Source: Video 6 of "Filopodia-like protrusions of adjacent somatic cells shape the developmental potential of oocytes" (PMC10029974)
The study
The authors ask what transzonal projections (TZPs), filopodia-like protrusions sent by the surrounding follicular cells to the oocyte, contribute to mouse oocyte development. They study mice with a full knockout, in all cell types, of myosin-X (Myo10), a structural component of TZPs.

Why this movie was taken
It is part of the examination of meiosis I in oocytes freed of follicular cells and maturing in culture. Prophase-arrested oocytes were injected with H2B-GFP cRNA to label chromosomes (cyan), then allowed to resume meiosis and filmed live by spinning disk microscopy. Rows: top, control; middle, Myo10-/- full labelled "PB"; bottom, Myo10-/- full labelled "no PB" (PB is polar body; the authors group knockout oocytes this way). Left column: maximum-intensity Z projection of H2B-GFP; right column: the same signal merged with brightfield. Images every 30 min, from 2 h 30 min to 18 h after nuclear envelope breakdown (NEBD). Scale bar 10 µm.

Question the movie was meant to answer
How are the chromosomes arranged over the course of meiosis I in each oocyte, and does this differ between control and Myo10-/- full oocytes?

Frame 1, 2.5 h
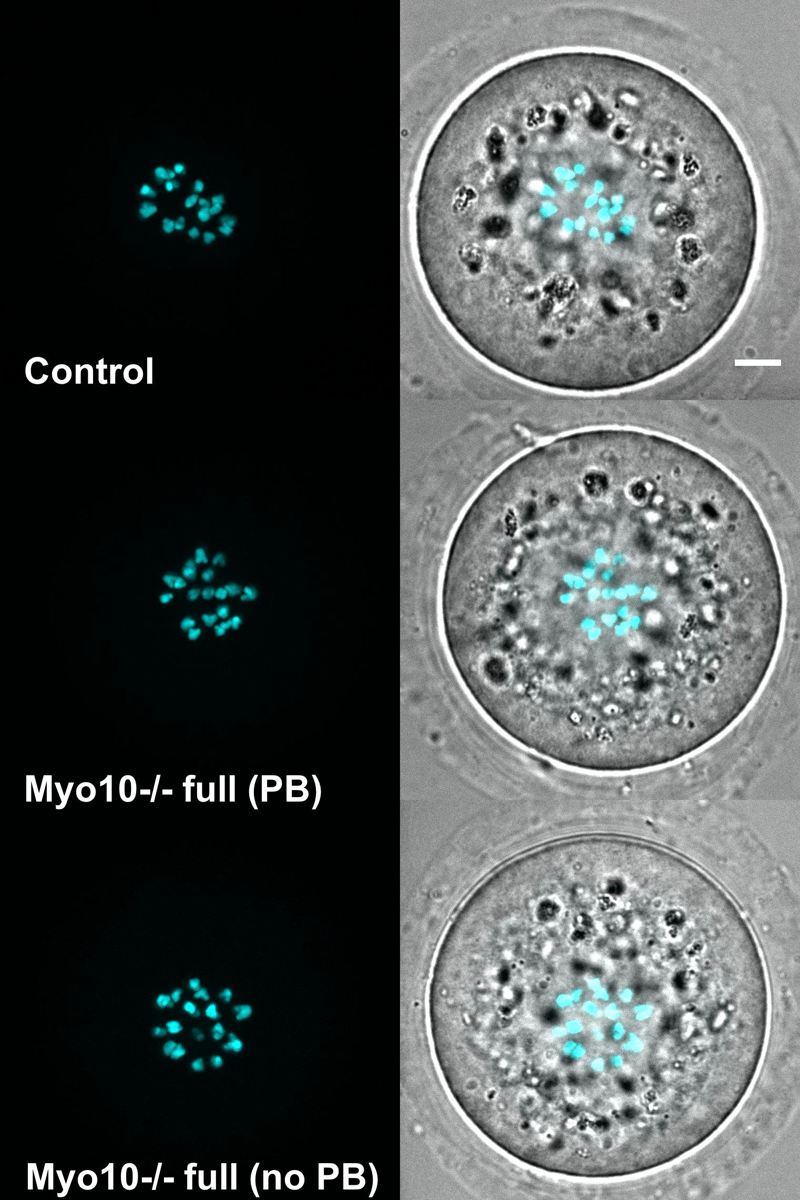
Each row follows one mouse oocyte, stripped of its follicular cells, through meiosis I. From work on normal oocytes, microtubules nucleated without centrioles gather around the 20 bivalents (paired homologous chromosomes), build a bipolar spindle over several hours, and align the bivalents at its equator. The spindle then moves to the cortex in an actin-dependent way, and after anaphase one set of homologues leaves in a small polar body. Because the follicular cells are gone, a defect in the knockouts would reflect either how the oocytes grew with fewer or altered TZPs, or a loss of Myo10 in the oocyte itself, since the knockout affects every cell type. When Myo10 was deleted only in oocytes, spindle migration, chromosome alignment and polar body extrusion stayed normal (PMC8077531), which makes the second explanation less likely.

At 2.5 h after NEBD all three oocytes are in early prometaphase: H2B-GFP marks compact, individually resolved bivalents, loosely scattered with no metaphase plate. They lie at the cell centre, in a zone with few large granules, where the spindle, unlabelled here, is probably assembling. None has extruded a polar body. The knockouts have condensed and dispersed their chromosomes much like the control, so at this stage nothing in chromosome arrangement predicts which one will fail to divide.

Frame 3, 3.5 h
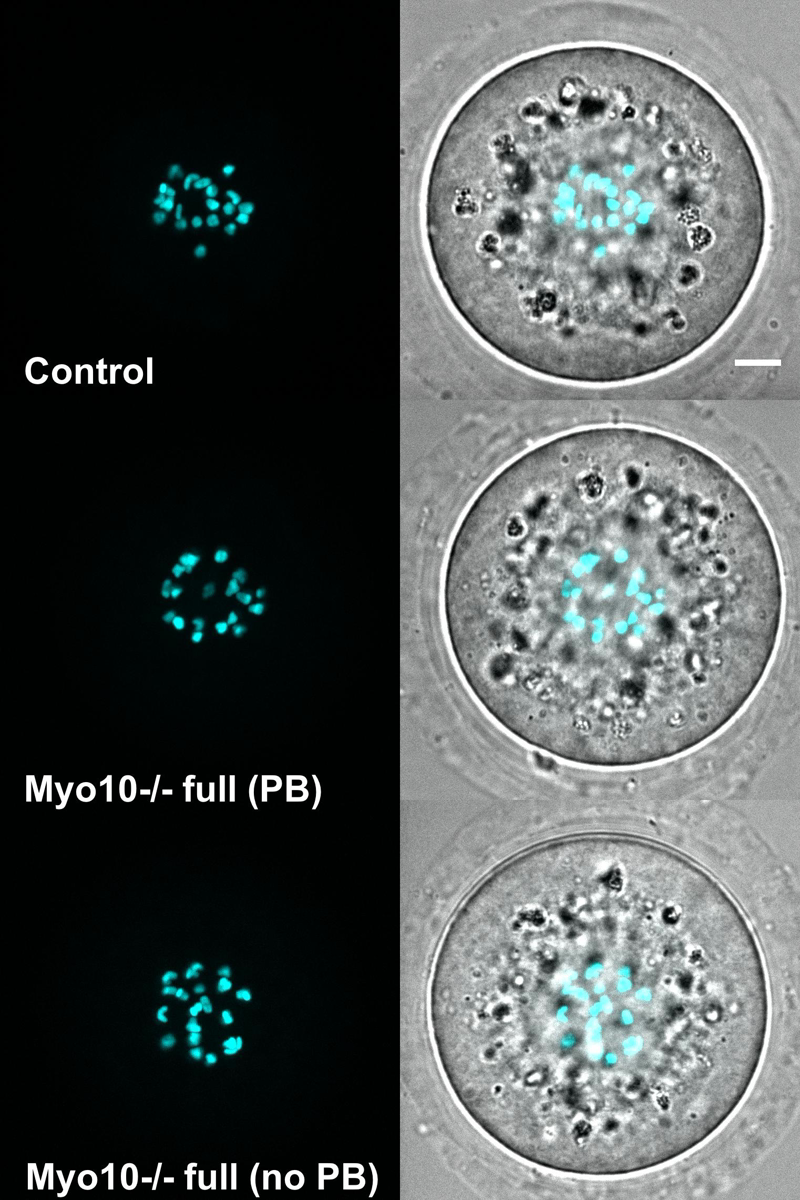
All three oocytes are still in prometaphase, and their bivalents are being rearranged without yet being aligned. The clearest change is in the Myo10-/- oocyte labelled PB: by 3.5 h its bivalents have moved outward into an open ring about 22 µm across, slightly wider than the original cluster of 18–19 µm, leaving only one or two faint ones inside. The control's bivalents also surround a small clear centre, with one now lying apart from the group, while the no-PB oocyte keeps a looser ring with several bivalents inside.

In other mouse oocytes, the early spindle is a ball of microtubules with the chromosomes arranged around it in a "prometaphase belt", and the ball then elongates perpendicular to that belt into a bipolar spindle (PMC5797964). That probably explains these rings, though a projection cannot distinguish a belt seen end-on from a hollow shell. The chromosomes stay at the centre of each cell, so spindle migration is not evident. Both knockouts can redistribute their bivalents, and the differences in ring shape could simply reflect viewing angle.

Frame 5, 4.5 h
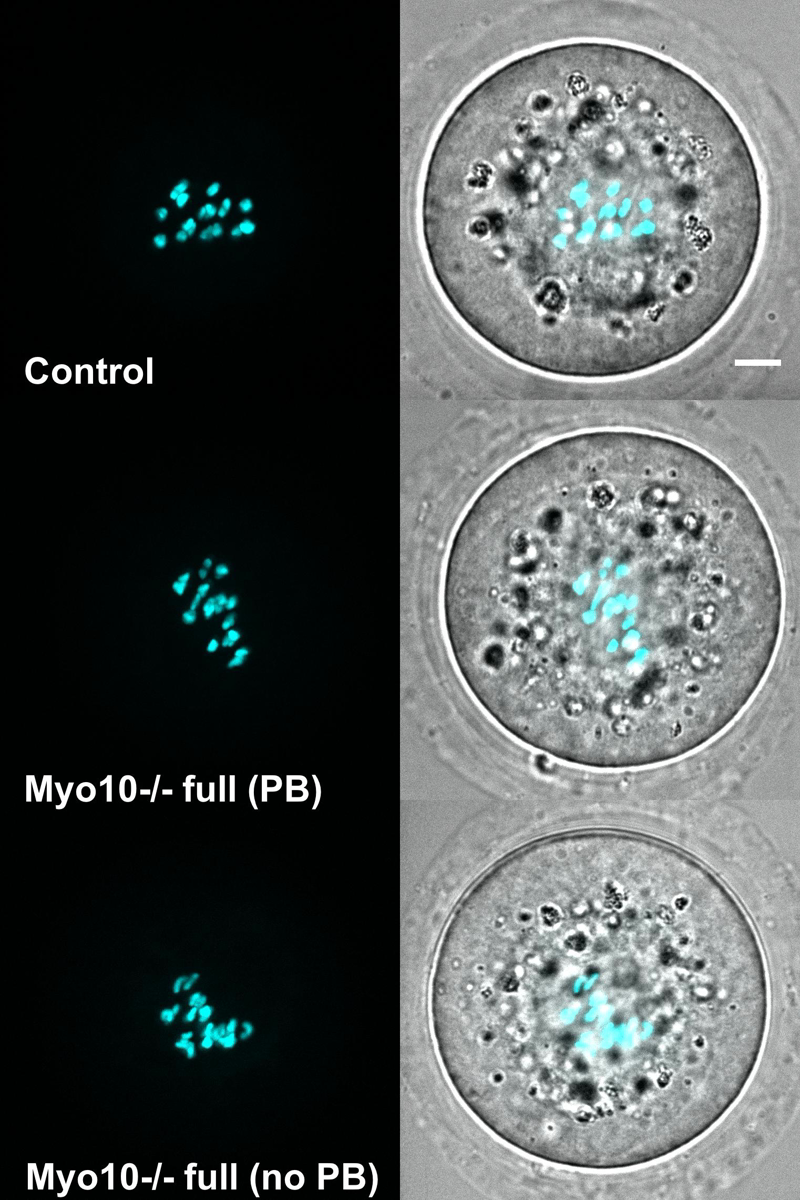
The bivalents are beginning to gather into bands in the control and the PB-labelled knockout, as expected when a spindle becomes bipolar and pulls them toward its equator. The PB oocyte gets there first: its open ring has become an oblique band by 4 h and is still one at 4.5 h, though loose. The control passes through an irregular cluster before forming a broad, uneven band. In both, the band is about as long as the ring was wide, which favours the earlier idea of a prometaphase belt, now turned nearly edge-on, over a hollow shell. Some of this change is therefore probably spindle rotation rather than new alignment.

The no-PB oocyte's ring opens into a bent arc at 4 h, then draws together into a tighter, L-shaped group. It may be lagging in alignment, or its belt may be tilted. One elongated body lies across the PB oocyte's band, perhaps a bivalent stretched toward opposite poles, or two overlapping. No chromosome set has approached the cortex.

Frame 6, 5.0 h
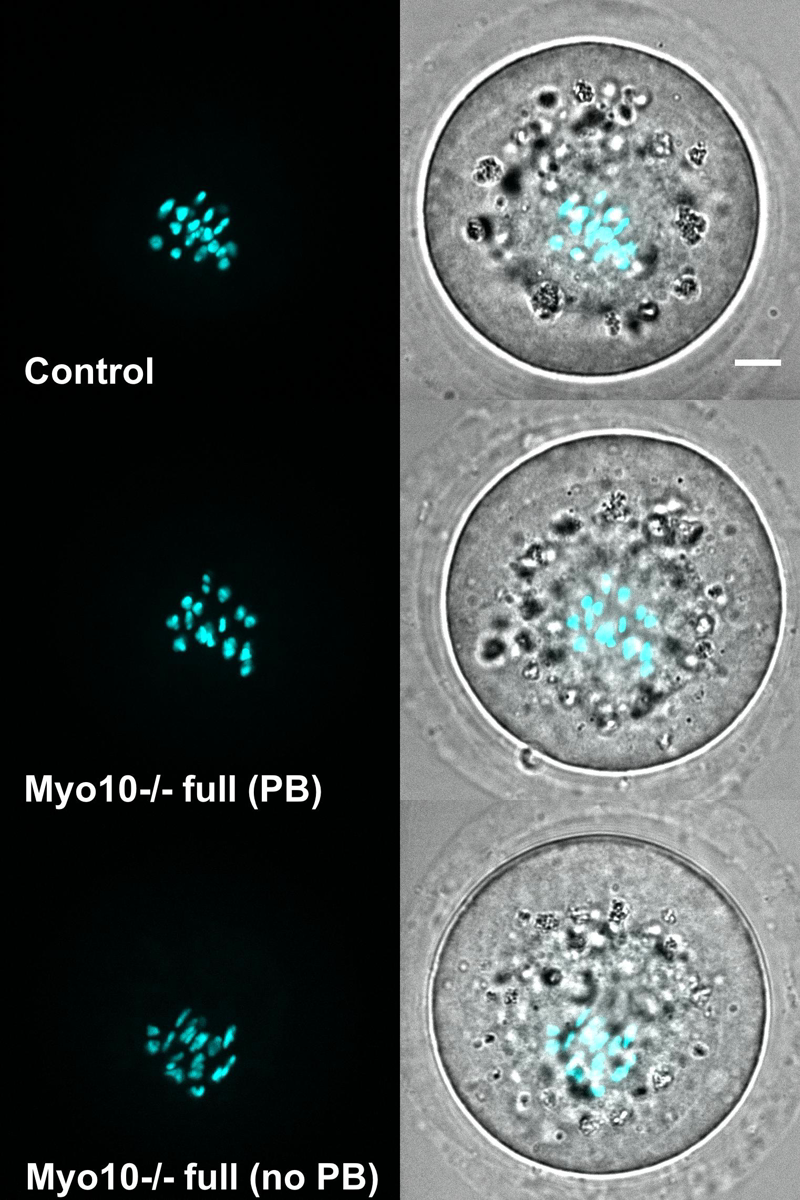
The bivalents are still being repositioned, and the bands seen at 4.5 h were not stable plates. The control's band has loosened into a broad oblique cluster, and the PB-labelled knockout's band has opened into a wide scatter, so the earlier suggestion that the PB oocyte was ahead in alignment no longer holds. Spindle tilting probably contributes, but so may real movement: in other mouse oocytes, stable kinetochore–microtubule attachments form late, and bivalents repeatedly lose and remake attachments.

In the no-PB knockout, the L-shaped group has spread out into well-separated bivalents, many elongated and roughly parallel, and several in the control share a similar common slant. This probably reflects bivalents stretched along a forming spindle axis, which would mean the no-PB oocyte can begin bi-orienting its chromosomes and weakens the idea that it lags. The PB oocyte's bivalents look rounder, perhaps because its axis tilts toward the viewer. The sets have also begun to leave the cell centre: the no-PB set now lies about 10 µm off it, up from 4 µm half an hour ago, and the other two about 5 µm off, which may be the start of spindle migration.

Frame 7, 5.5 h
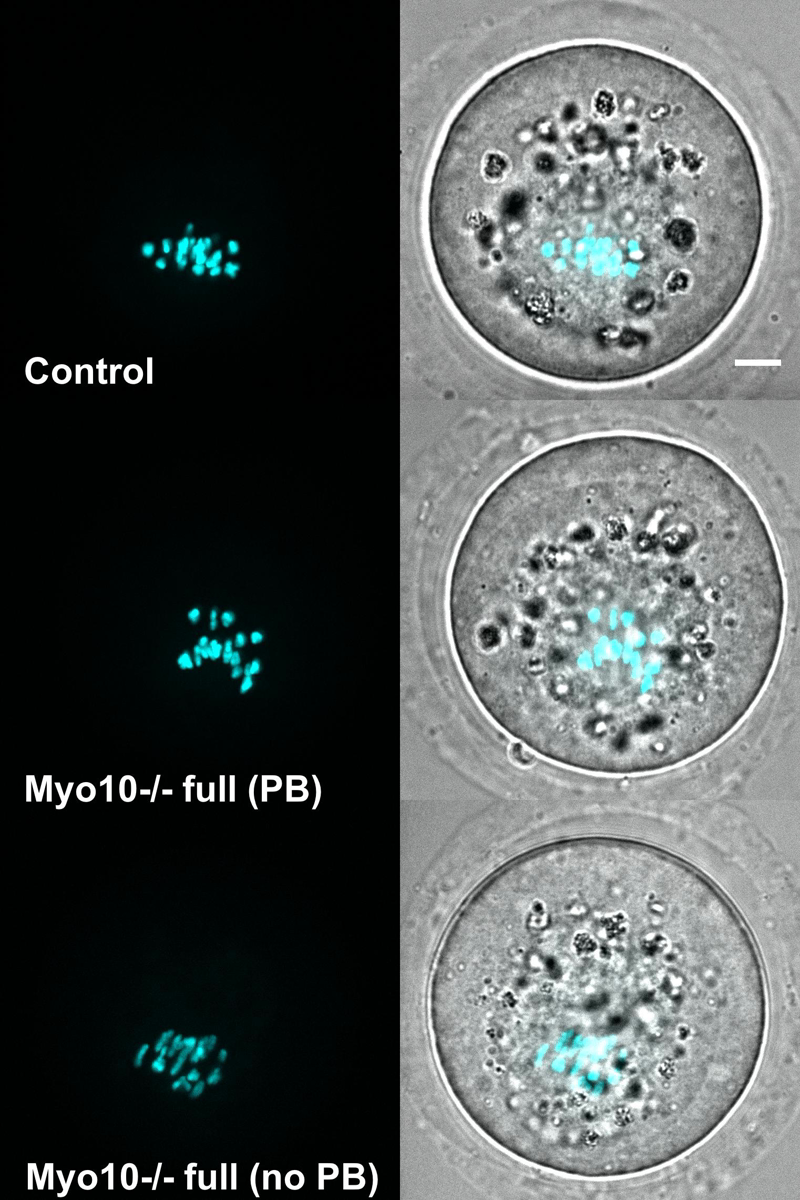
The bivalents are being drawn toward a common plane, most clearly in the control: its oblique cluster has flattened within 30 min into a band roughly half as deep as it is long. The control's bivalents also look rounder than at 5.0 h and have lost their common slant, so the spindle has probably reoriented while they congressed. The band is still ragged, and the earlier bands came apart, so this is not yet a stable metaphase plate.

In the no-PB knockout, the elongated bivalents remain parallel and now stand side by side across a shallow band. Keeping that alignment while drawing closer supports the idea of tension along a shared spindle axis, and argues further against an early alignment failure. The PB-labelled knockout is less ordered: most bivalents form a curved band, but three sit apart in a row, either not yet congressed or on the far side of a tilted belt. All three sets are moving outward as they align, and now lie 9–12 µm from the cell centre, so the unlabelled spindles are probably migrating in the knockouts as well as in the control.

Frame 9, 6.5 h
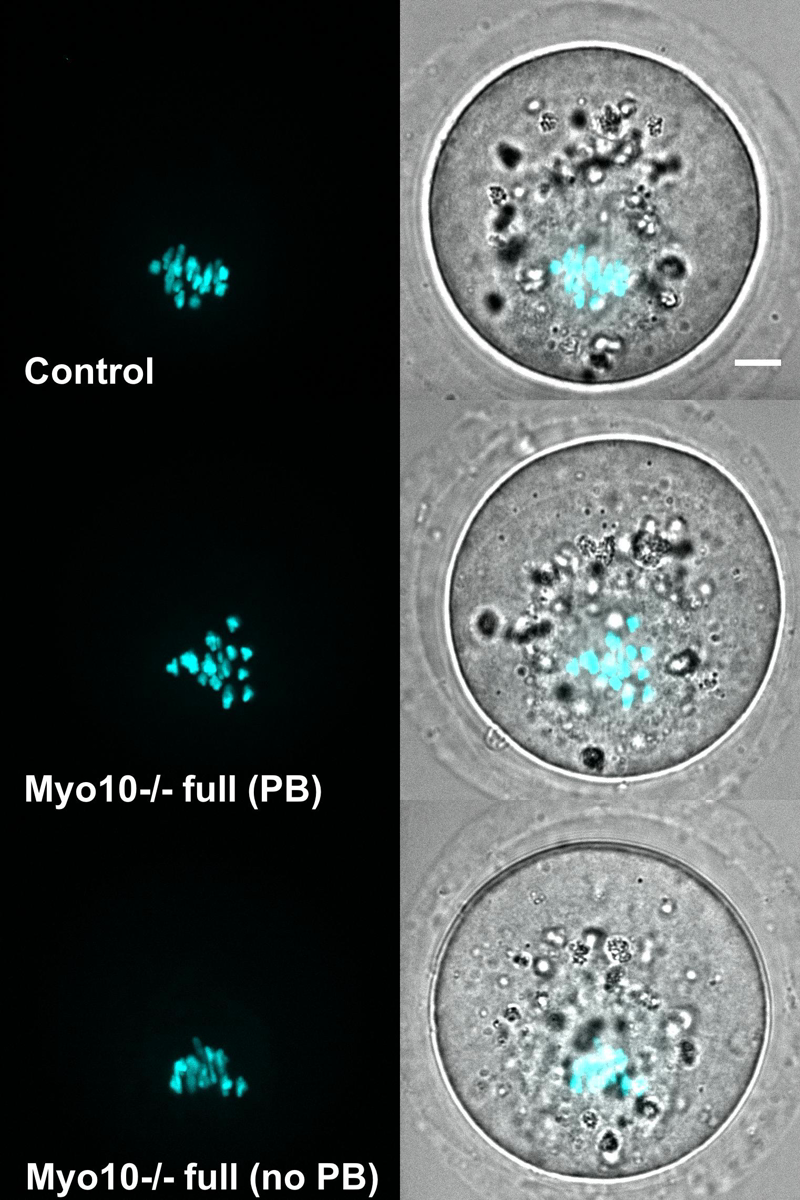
Bivalents in the control and the no-PB knockout appear to be coming under tension along a shared spindle axis, while those of the PB-labelled knockout remain unaligned. The control's band tilts at 6 h, then becomes shorter and deeper by 6.5 h. Its bivalents look elongated and roughly parallel again, so stretching toward opposite poles probably accounts for some of that depth, although several still lie off the main group.

In the no-PB knockout, a few bivalents sit above and below the main group at 6 h, but by 6.5 h the set has drawn into a tighter group of mostly parallel, elongated bodies. That suggests late congression of stragglers, so this oocyte can still gather its chromosomes. The PB oocyte's rounder bivalents shift from a scatter to a fan without forming a band; a tilted spindle or immature attachments could explain this.

Spindle migration is now evident in all three oocytes, judged by their chromosomes: each set lies about 13 µm from the cell centre, 9–11 µm farther out than at 4.5 h, with about 23 µm left to the nearer cortex. Migration therefore starts before alignment is finished, and it does not set the knockouts apart. None has entered anaphase.

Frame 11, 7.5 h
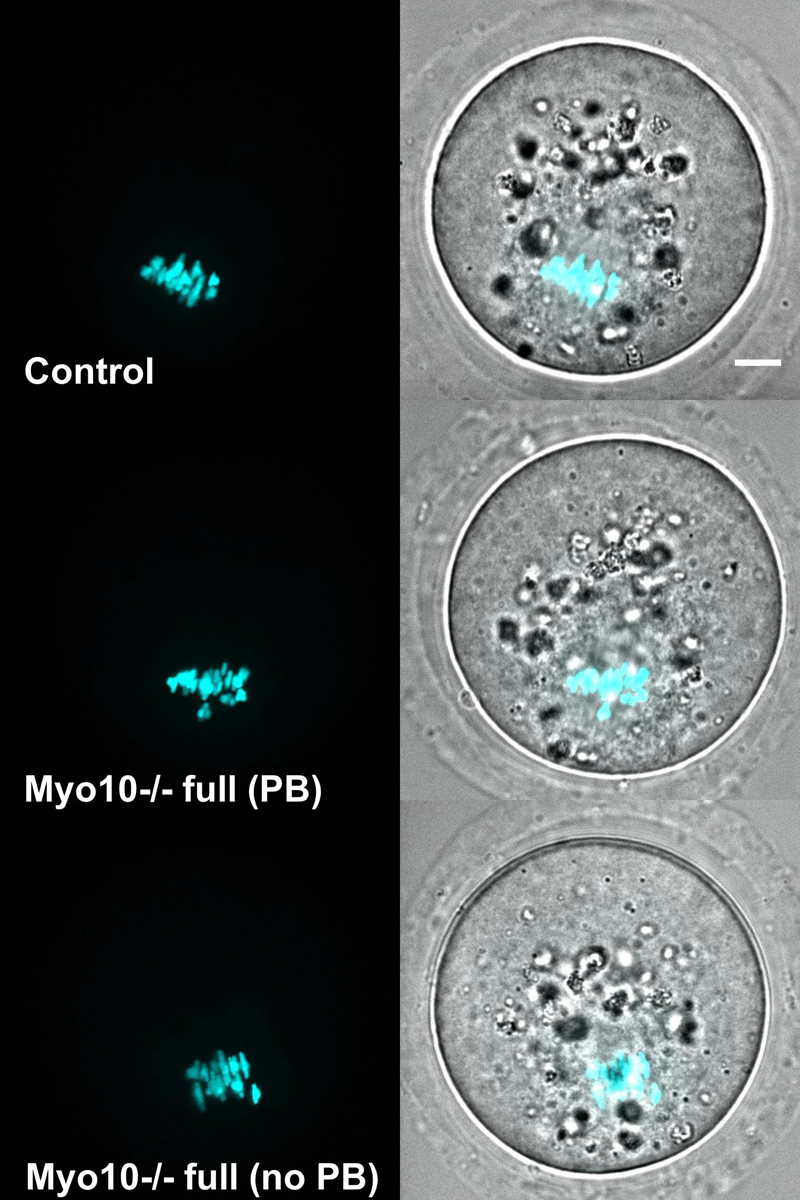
Bivalents in the control are now held in a plate-like arrangement. Its band has lost the outliers seen at 6.5 h, and from 7 to 7.5 h it keeps the same oblique tilt, with elongated bivalents lying side by side across it. This is the first control band to persist between frames, so most homologue pairs are probably bi-oriented, pulled toward opposite poles while still joined.

The PB-labelled knockout has caught up substantially. Its fan contracts by 7 h and becomes a flatter band by 7.5 h, with one bivalent still outside. Real congression probably contributes, though spindle tilt could also make the set look flatter.

In the no-PB knockout, a bivalent stands apart at 7 h, so the gathering at 6.5 h was not complete; by 7.5 h the set is compact and mostly parallel again, with one bivalent at its edge. Its alignment is looser than the control's, but not clearly failing. All three sets have continued outward, to 15–17 µm from the cell centre and about 20 µm from the cortex. Other mouse oocytes have spindles about 31 µm long just before dividing (PMC8077531), so the leading poles here are probably within several micrometres of the cortex. None has begun anaphase.

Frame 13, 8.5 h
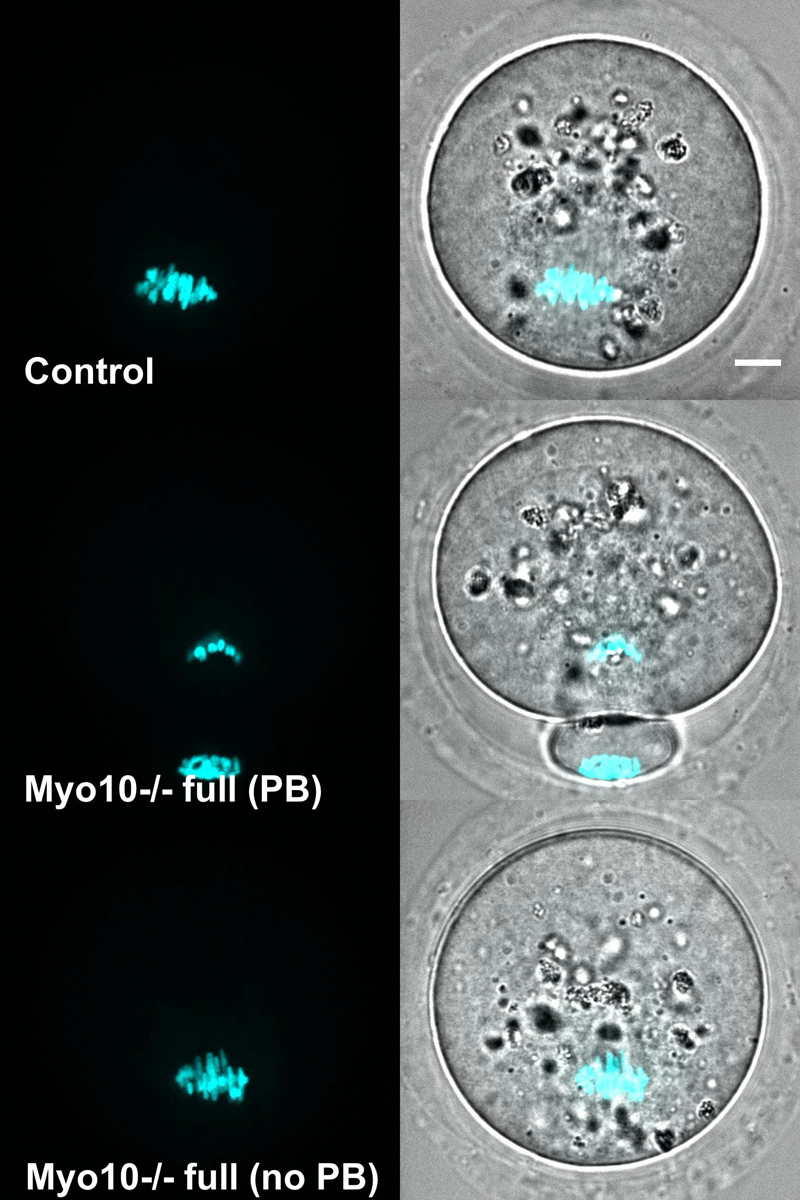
The PB-labelled Myo10-/- oocyte has segregated its homologues and pushed out a polar body within 30 min, ahead of the control. At 8 h its bivalents formed a compact band that had taken in the outlier, with the equator about 17 µm from the cortex after migrating from the cell centre. Half a spindle length would reach almost that far, so one pole was probably close under the cortex already. By 8.5 h two sets lie roughly 25 µm apart, the outer one in the polar body. Spindle elongation with cortical outpocketing probably carried that set outward. APC/C-driven separase activation, which releases homologues, presumably triggered this. The retained set looks smaller, but viewing angle or incomplete depth coverage could explain that, so unequal segregation is not established. Complete abscission cannot be judged.

The control's plate keeps its tilt at 8 h, with a bivalent at its edge, then becomes nearly level and compact. The no-PB oocyte's elongated bivalents now stand parallel in a clear plate, suggesting bi-orientation, and it too has migrated, to about 19 µm from the cortex. Neither has divided, so the no-PB oocyte is not yet abnormal.

